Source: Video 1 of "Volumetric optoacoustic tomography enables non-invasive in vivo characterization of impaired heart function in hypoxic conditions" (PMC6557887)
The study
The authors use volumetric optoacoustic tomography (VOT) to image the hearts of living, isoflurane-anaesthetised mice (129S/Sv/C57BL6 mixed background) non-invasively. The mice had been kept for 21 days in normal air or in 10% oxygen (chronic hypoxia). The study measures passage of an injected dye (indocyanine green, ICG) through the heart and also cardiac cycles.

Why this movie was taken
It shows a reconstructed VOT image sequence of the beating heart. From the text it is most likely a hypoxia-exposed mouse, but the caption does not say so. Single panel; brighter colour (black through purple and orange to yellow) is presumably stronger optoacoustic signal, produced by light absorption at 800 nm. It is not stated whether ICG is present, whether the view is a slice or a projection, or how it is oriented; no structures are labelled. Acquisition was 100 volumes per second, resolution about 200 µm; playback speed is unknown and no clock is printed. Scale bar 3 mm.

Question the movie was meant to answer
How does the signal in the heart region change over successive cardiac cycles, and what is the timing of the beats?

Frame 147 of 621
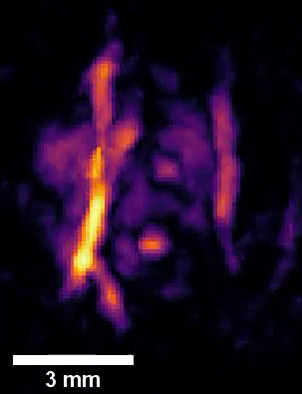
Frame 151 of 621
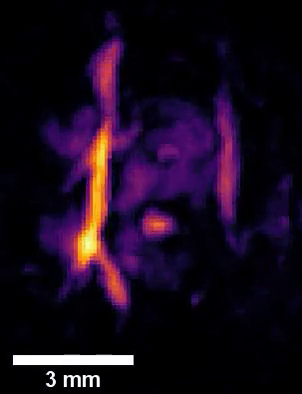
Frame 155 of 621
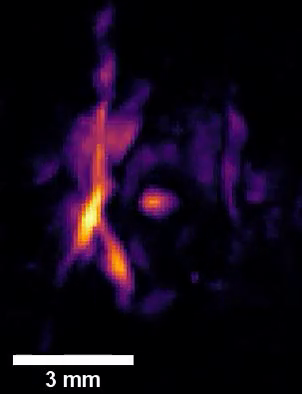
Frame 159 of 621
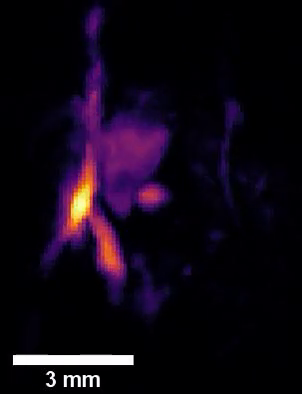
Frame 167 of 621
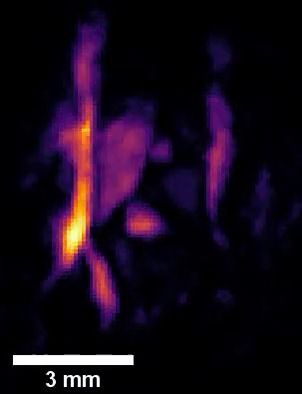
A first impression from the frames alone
Some beats come late, and the heart then stands nearly still in one state without a visible failed contraction. Seen: the usual cycle is about 20 frames, but it lengthens to about 28 before the first breath and to about 36, 30 and 38-40 in single cycles near frames 360, 440 and 575. The added time falls almost wholly in the flank state, while the emptied-to-full stretch stays near 18-20 frames. The pool does not vanish and return during the rests. Inference: if the pool is an atrium, conducted block would show an atrial contraction without a ventricular response; none is apparent, and the lengths are not all multiples of 20. Sinus slowing or pauses fit better than regularly dropped beats. The background does not mention arrhythmia, and averaging over cycles would hide it.

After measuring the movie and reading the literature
Late heartbeats: one likely atrium pauses too
In one anaesthetised mouse, probably kept in low oxygen, 7 heartbeats come up to twice as late as usual, and in the 6 that could be tested a region that is probably an upper chamber shows no full-sized contraction during the wait, which fits a slow pacemaker better than the blocked conduction the authors suggested.

No ECG, normoxic movie or chamber label is available, so the cause of the late beats is untested, and everything below concerns one movie of one mouse.

Seen: a patch between the chest vessels (the pool) brightens once per beat, usually every 19.8 frames (n = 15), but 7 cycles last 25-38 frames. The extra time lies in the pool-low state. In the two longest rests the heart scarcely changes, with pixel excursion about a third of ordinary beats. The kept frames are not copies. The first reader's observation is right; it missed one 25-frame cycle.

The reader looked for block in the pool. Timing suggests the flank, left of the bright vessel, is the better atrial readout: it empties about ten frames before the pool brightens and the right-hand patch shrinks. Earlier imaging by this group puts the right heart at image left. That identity is inferred. In regular beats the flank empties together with the pool's decline; in 6 of 6 testable long beats the pool declines first and the flank empties 5.5-19 frames later, so flank emptying is not merely ventricular relaxation.

If a steady atrium were beating with one response dropped, the flank should empty about 20 frames after its last emptying. It empties there in 11 of 11 regular cycles (50-71 units) and in 0 of 6 testable long cycles (at most 4.7 units, while filling by 47-64). The limit matters: an added full-sized drop is recovered at about 30 units, but half-sized or smaller would pass unseen. A second candidate region at upper right gives no usable reading.

Cycle ratios run 1.26, 1.36, 1.42, 1.45, 1.53, 1.85, 1.91; only one is within 0.15 of two. The flank-to-pool delay is not lengthened in long cycles; it is about one frame shorter. Against this, two ratios are near two, and the short run after breath 2 keeps its rhythm grid, as AV block would.

The paper already reports these beats in three of four hypoxic mice and none in normoxic mice, and cites this video. It prefers AV block and concedes that atrial movement may have been unresolved. Yet its median ratio is 1.76, and its plotted atrial traces show no deep dip in the pause. Fig 2 is lung histology.

So the observation is published; what is left is a one-movie argument that at least this record fits sinus-level slowing better than dropped beats. Sinus slowing is known in hypertensive rats, and isoflurane with fentanyl gave no such arrhythmia in mice. Breath, vagal tone, anaesthesia or hypoxia cannot be separated with two breaths. P waves sought in the rests by simultaneous ECG would decide.

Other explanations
1. Second-degree AV block with steady sinus rate (authors): about 15%. For: 2 of 7 ratios are 1.85-1.91; the run after breath 2 keeps its grid (R 0.98, 4 beats); weak atrial beats cannot be excluded. Against: 5 of 7 ratios are 1.26-1.53; no full flank drop in 6 of 6; no lengthened delay. In Fig 3C the RA and LA traces show one deep dip per long cycle, with only shallow notches between that also occur in ordinary cycles.
2. Blocked premature atrial beats: about 10%. For: would give pauses under 2x. Against: no extra drop seen, but one hidden in ventricular systole is not excluded.
3. Breath-linked vagal arrhythmia, a subtype of the best explanation: three long cycles precede breath 1 and beats are then regular, but others fall mid-interval and after breath 2. Two breaths only: cannot tell.
4. Frozen, duplicated or dropped volumes: about 3%. Against: kept frames differ and the flank fills smoothly; odd/even copies could not be checked.
5. Flank is not an atrium, so atrial rhythm is unread: about 15-20%, overlapping the above.

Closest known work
Nearest: PMC6557887 (source, opened): the same late beats, in 3 of 4 hypoxic mice, called AV block. What is left: in this one movie, the timing and missing flank drop speak against regularly dropped beats.
PMC10150205 (opened, passages): monocrotaline pulmonary hypertension in rats lowers heart rate under isoflurane and intrinsic rate; same level (sinus), but another model and species, and sustained slowing, not single pauses.
PMC10063441 (opened, passages): medetomidine/midazolam/fentanyl in mice gives sinus arrhythmia (9/10) and AV block (5/10); isoflurane/fentanyl gives none. So isoflurane is not an obvious sole cause, though depth may differ.
PMC7797307 (opened, passages): human apnoea; short-term hypoxia does not add bradyarrhythmia, and it cites altitude work where it does; sinus pause is among the events.
PMC4486932 (opened, passages): optoacoustic mouse heart, right heart at image left; supports but does not prove flank = right atrium.
PMC8327163 (opened, passages): isoflurane lengthens PR and RR in mice; no pauses in those passages.

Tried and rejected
Template projection for a hidden atrial contraction: rejected, since the template also answers to ventricular relaxation (about 4000) and scores late true events low (2300-3100).
Second atrial readout in the upper right: uninformative.
Injection test: limits the claim to full-sized contractions.
Rest image against cycle phases: best match at cycle end (0.91-0.93), but all values are high.
Phase grid: short runs, mixed result.
The reader's argument that the pool does not vanish and return rests on the pool being an atrium; timing favours the flank, so that argument was replaced. My earlier wording 'constant delay' was wrong: it is 1.2 frames shorter in long cycles.
Breath coupling: two breaths, undecided.

